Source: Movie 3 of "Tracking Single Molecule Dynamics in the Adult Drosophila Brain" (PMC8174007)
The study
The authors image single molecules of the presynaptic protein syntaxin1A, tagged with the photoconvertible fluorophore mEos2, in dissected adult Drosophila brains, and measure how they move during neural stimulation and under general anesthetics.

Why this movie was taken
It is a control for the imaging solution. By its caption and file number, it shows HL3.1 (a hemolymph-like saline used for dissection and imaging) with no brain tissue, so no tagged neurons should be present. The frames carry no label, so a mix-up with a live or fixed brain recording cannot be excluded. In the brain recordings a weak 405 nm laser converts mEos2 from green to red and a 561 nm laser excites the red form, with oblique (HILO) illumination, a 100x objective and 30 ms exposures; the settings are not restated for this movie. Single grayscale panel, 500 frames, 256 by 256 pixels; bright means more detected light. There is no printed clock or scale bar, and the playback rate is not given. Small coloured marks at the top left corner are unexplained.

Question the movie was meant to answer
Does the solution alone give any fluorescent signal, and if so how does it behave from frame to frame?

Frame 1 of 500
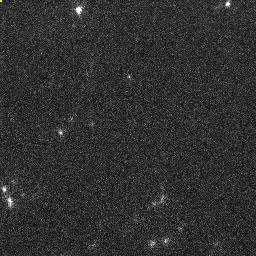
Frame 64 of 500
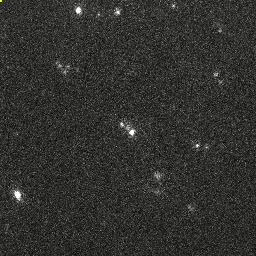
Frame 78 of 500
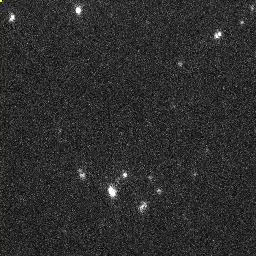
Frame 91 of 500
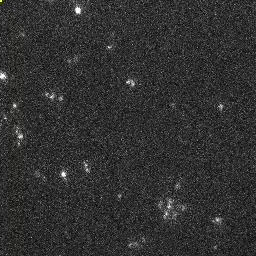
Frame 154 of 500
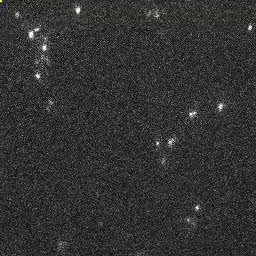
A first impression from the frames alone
The saline carries a lasting supply of mobile fluorescent particles whose spread suggests tens of nanometres, not salts or free fluorescent protein. Frames: emitters are present from 1 to 500 with no steady fall in number, and most are elsewhere in the next frame. The Summary's displacements over one, two and three frames (about 1.5, 2.3 and 2.7 micrometres if pixels are near 0.1 micrometre) grow roughly as the square root of time, as diffusion requires. Knowledge: two-dimensional mean squared displacement is 4Dt. Inference: at 30 ms per frame this gives D of roughly 20 square micrometres per second and, by Stokes-Einstein in water, a radius near 10 nm. That is larger and slower than one free mEos2 or any HL3.1 ingredient, and closer to a protein aggregate, small vesicle or nanoparticle. Pixel size and interval are assumed, and faster particles may be blurred out of detection, so the size is only an order of magnitude. The background names no such component.

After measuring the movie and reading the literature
Fast drifting specks in fly saline, size unknown
In the one tissue-free saline movie, fluorescent specks keep appearing and move quickly and randomly, as the authors already noted, but their spread cannot tell large particles from small molecules that pause briefly on the glass.

The test that matters most to the size claim went against it, and also against my own first alternative. Both rest on turning spread into one or more diffusion coefficients. When I simulated particles that pause for a few milliseconds on the glass, a single population at 40 square micrometres per second gave the closest match of eight simulations, and the mixture fit wrongly reported extra fast or slow classes. From this one movie the size cannot be fixed.

What is seen is simpler. Saline without tissue shows about 21 spots per frame through all 500 frames, richer in the first 50 and without sustained decline afterwards. Only 24.7% of spots are found again at the same place in the next frame, against 73.2% in the live and 69.5% in the fixed brain movie. Pair counts corrected for chance spread outward and fade over four lags, and the image correlation widens from lag one to two with no net shift. It does not widen cleanly after that. Random motion in the liquid is the best account; noise, drift and repeated frames are poor ones.

The reader's evidence for diffusion is weak in itself. Nearest-neighbour distances match the quoted numbers, but level off at 37-38 pixels, the distance between unrelated spots. A simulation at 20 square micrometres per second does reproduce the first step. A freely moving population with any single coefficient fits the whole correlation poorly. A mixture fits better, with a fast part in 4 of 4 quarters, but that part sits at the edge of the grid or shifts with the fitted radius, and pauses can imitate it. Stays of five frames or more do occur: 64 against none after shuffling. That they are on glass is inferred.

Being visible at 30 milliseconds does not imply a large particle: labelled short DNA at about 70 square micrometres per second was imaged in water with similar light. Known sucrose nanoparticles are too large and fluoresce at the wrong wavelengths.

The source paper already says that HL3.1 alone gives highly mobile bright spots that could be localized but not tracked. The passages and figures I opened give no mobility or size for them. Fluorescent impurities are an old nuisance. So the observation is real and already reported; the diffusion part of the interpretation is supported; the tens-of-nanometres part is untested. Glycerol, filters, shorter exposures and water-only glass are needed, and none can be done with this file.

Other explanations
1. One freely diffusing population of about 10 nm radius (reader). For: D=20 matches the lag-1 distance. Against: poor single-D fit. About 15% without pauses; larger particles are not excluded once pauses are allowed (D=20 with 3 ms pauses, rms 0.024).
2. One population with short pauses on the glass. For: best shape match (rms 0.021), 64 holds. Against: only 5 pause settings tried, with a different focus height from the non-pausing simulations; the D=90 settings matched worse (0.041-0.051). About 40%.
3. Mixture of sizes with a fast, single-molecule part. For: fast part in 4 of 4 quarters. Against: the fitted value sits at the grid edge or shifts with radius; false fast parts arise from pauses. About 35%, with or without pauses.
4. Sucrose nanoparticles (PMC4452213). For: sucrose and trehalose are in HL3.1. Against: 100-200 nm size means D about 2-4 um2/s; peaks 280/390 and 340/420 nm. About 5%.
5. Noise, blinking in place, drift or repeated frames: about 2%, against checks.
6. Mislabelled brain movie: about 3%; mobility is unlike both brain movies.

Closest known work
Nearest: PMC8174007 (source, opened in extracts): same movie and same highly mobile, untrackable spots. What remains new is only the chance-corrected measurement and the demonstration that size is undetermined.
PMC6895709 (opened): inclined wide-field imaging of freely diffusing single molecules, irregular images; differs in deliberate labels.
PMC6210800 (opened in extracts): fluorescent impurities from sample preparation in localization microscopy; differs in surface samples and spectra.
PMC5974193 (opened): single-emitter impurity in toluene, 580-610 nm; differs in solvent and dried sample.
PMC4452213 (opened): nanoparticle impurities in sucrose; differs in size, colour and method.
PMC5171881 (opened in extracts): syntaxin1A-mEos2 in larval terminals; no saline-only particles seen in the extracts.
The HL3.1 search gave no direct report.

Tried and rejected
My first submitted claim, that a mixture with a single-protein-sized part fits better than one size: withdrawn as a conclusion after the stop-and-go simulations.
Nearest-neighbour displacement: saturates at chance.
Correlation width at lags 3-4: does not keep rising, so only lags 1-2 used.
Fourier-ratio D: biased low in simulations (D=20 read as about 8), not used as absolute.
Mixture fit: recovered simulated D of 10, 20 and 90 without pauses, and a 20+90 mixture roughly (48% at 20, 14% at 40, 38% at 90), but misread pausing particles.
Plain mixed simulation 10+90: only slightly nearer than D=20 (0.046 against 0.051).
Low spot count for simulated D=90 (2.3/frame) as evidence against fast molecules: dropped, since brighter D=90 emitters gave 31.4/frame.
Isolated spots against dot chains: chains had more excess neighbours at 6-30 px in the next frame, but chains also contain more spots; not decisive.
Brightness as identity: not attempted, display scaling unknown.

